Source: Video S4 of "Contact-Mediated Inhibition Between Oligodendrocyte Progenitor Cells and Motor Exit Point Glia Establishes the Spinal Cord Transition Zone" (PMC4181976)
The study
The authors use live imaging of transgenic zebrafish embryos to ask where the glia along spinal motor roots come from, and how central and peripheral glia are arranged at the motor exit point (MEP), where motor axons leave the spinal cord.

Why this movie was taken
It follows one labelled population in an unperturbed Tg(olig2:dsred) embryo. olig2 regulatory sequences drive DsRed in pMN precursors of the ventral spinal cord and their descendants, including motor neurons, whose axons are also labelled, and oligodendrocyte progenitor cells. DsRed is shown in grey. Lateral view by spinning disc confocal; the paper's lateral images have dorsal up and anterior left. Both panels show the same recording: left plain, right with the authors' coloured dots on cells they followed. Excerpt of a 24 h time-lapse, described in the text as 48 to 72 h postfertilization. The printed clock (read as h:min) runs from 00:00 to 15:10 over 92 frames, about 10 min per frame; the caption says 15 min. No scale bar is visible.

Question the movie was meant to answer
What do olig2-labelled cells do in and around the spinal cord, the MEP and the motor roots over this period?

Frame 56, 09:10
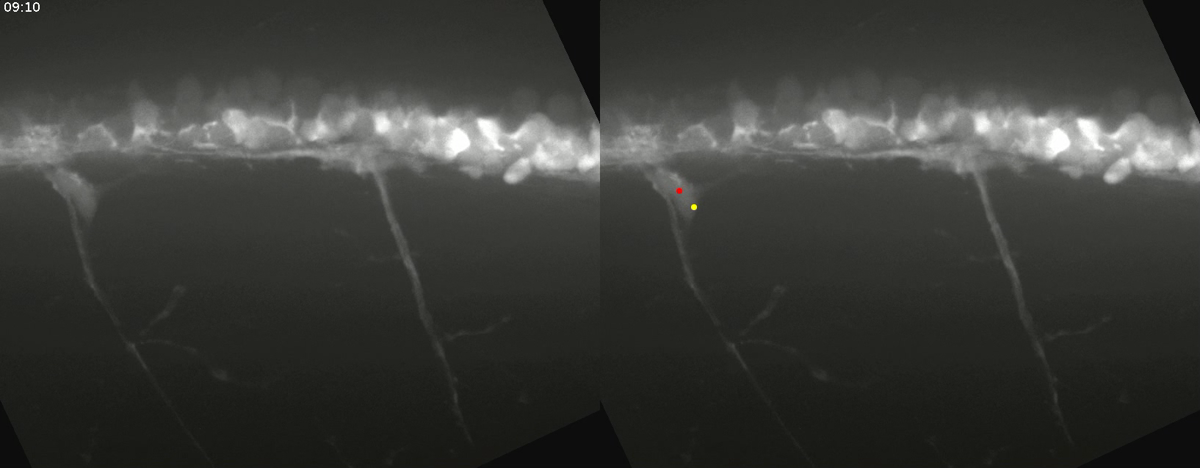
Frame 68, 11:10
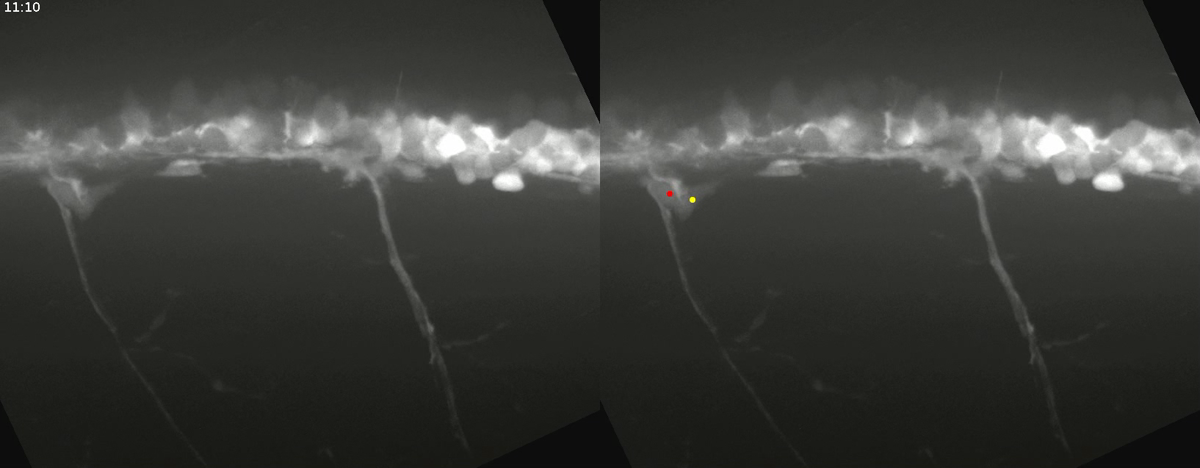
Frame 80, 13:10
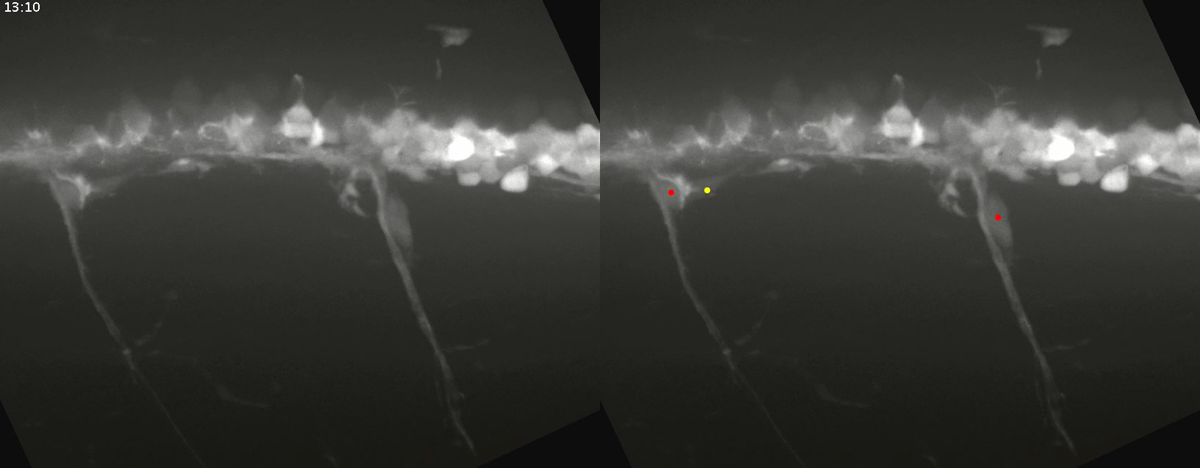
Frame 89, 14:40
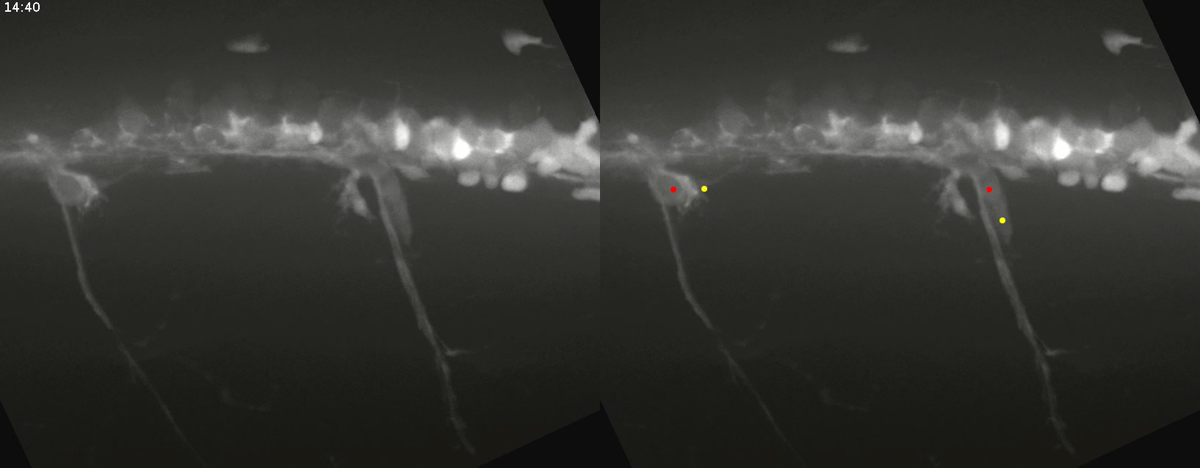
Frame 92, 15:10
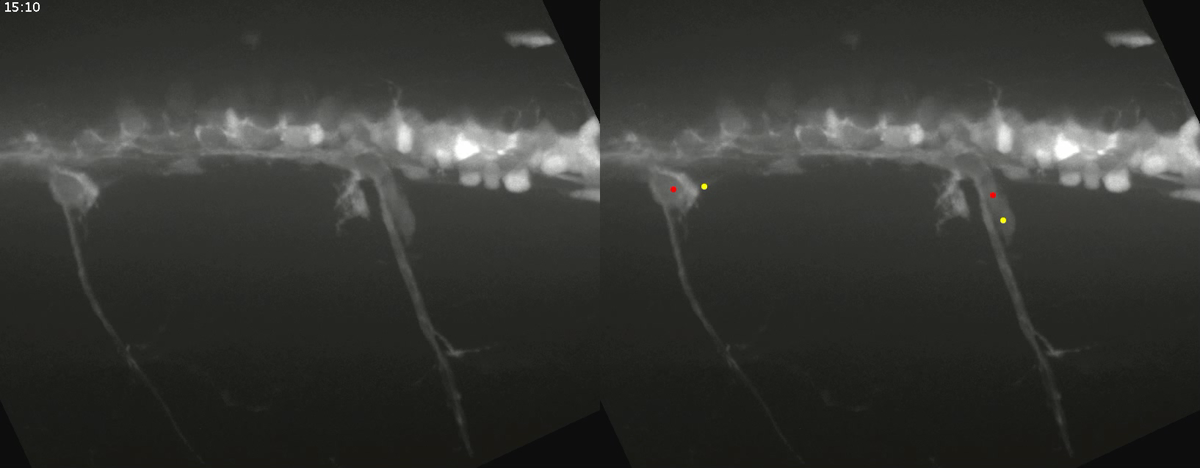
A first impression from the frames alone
A bright branched protrusion from the cord probes the exit point before the emigrant leaves, then becomes a lasting tuft beside it. Frames show twigs reaching out of the cord at about frames 60-61 and 65-66 and pulling back, then a branched tuft growing from frame 72 to 76. It stays joined to the cord, brighter than the emigrant, to frame 92. Its stable phase begins as the dim emigrant appears (frames 72-80), not before. Established knowledge: OPC processes are reported to retract on touching motor exit point glia, so hours of persistence within about a cell's width of one is unexpected. Inference: an OPC process may be stabilised while the border is immature, or it may not be in contact at depth.

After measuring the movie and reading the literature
Bright cord-rooted tufts persist beside exit-point glia
In one untreated zebrafish embryo, bright branched processes joined to the spinal cord stayed for hours at both visible motor roots (2 of 2), close to glial cells that are reported to make such processes withdraw within minutes, but the identity of the processes and actual contact were not tested.

Not testable here, and needed for the strongest claim: whether the tufts are oligodendrocyte progenitor (OPC) processes, whether they touch the glia, and what keeps them there. The movie has one colour and no depth.

OPCs are thought to be kept inside the cord because their processes withdraw on touching motor exit point (MEP) glia. In this one olig2:dsred embryo, lasting branched tufts are seen outside the cord at 2 of 2 roots.

At the posterior root, small twigs leave the cord anterior to the axons at frames 60-61 and 65-67 and pull back by frame 71. From frame 73 a tuft grows and persists: 98 px at frame 73, 750 at 78, 1094 at 92, against at most 2 px in frames 1-55. That is at least 3 h 10 min. The dim emigrant appears at the same time, across the axons. Drift, bleaching and splices do not explain it; the gap between the roots has none.

The first reader missed the anterior root, where a bright rim on the emigrant is sustained from about frame 57 and becomes a ruffled tuft to frame 92. That emigrant had left hours earlier, so co-timing holds at 1 of 2 roots and an immature border is not supported. The anterior timing is by eye; the pixel count is not specific to the tuft (275 at frame 37 without one).

I favour an OPC process: it joins the cord and resembles the processes the authors call OPC after MEP glia ablation. Its brightest parts exceed the emigrant, in the direction expected from a published 7.68-fold difference, but by much less, and with unlike statistics. Its mean brightness is below that of the axon bundle, so brightness does not exclude a motor axon branch, the main rival; Fig. 4E shows tufted axon ends. At the anterior root a process of the emigrant itself also remains possible.

The paper reports wild-type processes lasting typically no more than 10 min (n = 8 nerves), as in S1, and lasting ones after ablation (S6). None of the 3 other unablated movies repeats the tufts, though they use another reporter. The passages on Video S4 do not mention them, and Fig. 4A ends earlier. Fig. 9B may already plot one long wild-type nerve. A likely relevant later paper could not be opened.

The lasting tufts are solid in this embryo. An exception to contact repulsion is possible, not shown, and should not be extended beyond these two roots.

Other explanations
(1) Motor axon branch or growth cone (about 22%). For: olig2:dsred labels axons; Fig. 4E shows tufted red branches on a motor nerve at 72 hpf; tuft mean brightness lies below that of the root. Against: those tufts are distal; this one leaves the cord anterior to the root, spreads as ruffles and does not advance along a path for 3 h.
(2) Process of the MEP glial emigrant (about 12%). For: S3 shows dynamic MEP glial processes, and a fine filament reaches the root; at the anterior root tuft and emigrant overlap, so it cannot be excluded there. Against at the posterior root: twigs precede the emigrant by up to 2 h and the neck joins the cord on the other side of the axons.
(3) OPC process at another depth, not touching the glia. This concerns contact, not identity; not excludable without the stack, and it would leave contact repulsion intact.
(4) Another DsRed-bearing cell or the contralateral side projected in (about 5%). Against: stable neck, gradual outgrowth.
(5) Display or focus artefact (under 2%): a check and the empty gap in a check.

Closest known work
Nearest opened: PMC4181976 (source). Same place, stage and reporter; brief sampling in wild type, lasting OPC processes only after MEP glia loss. Left as new: lasting cord-rooted tufts at 2 of 2 roots of one unablated embryo with MEP glia beside them, apart from the possible single nerve in Fig. 9B. PMC6190867 (passages opened): review repeating immediate retraction, no exception in those passages. PMC7886336 (passages opened): OPC versus MEP glia olig2:egfp brightness only. PMC10562931 (passages opened): nothing on this in them. PMC6461400 (Fontenas 2019, adenosine and OPC migration at exit points): likely most relevant, not in the open collection, unread. PMC9207214: search result only; oligodendrocyte-lineage cells at the dorsal root entry zone.

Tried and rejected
Display, drift or splice artefact: rejected. Generic cord-edge feature: rejected, inter-root gap empty. Posterior tuft unique: rejected, the anterior root has one. Immature border or a just-exited emigrant as the requirement: not supported, 1 of 2 roots. 'Outshines the whole axon bundle': withdrawn, since tuft mean is below root mean. Anterior bright-pixel count as a tuft-specific measure: withdrawn, 275 at frame 37 without a tuft. S6 green count as positive control for lasting OPC tufts: 0 to frame 57, then up to about 2100 at one ablated root and about 70-300 at the other from frame 81; at the first root cell bodies are included. S1 as a control for brief sampling: process visible from about frame 46 and gone by frame 70, most of that a frozen 90-min frame. A check failed on a plotting error, redone in a check.

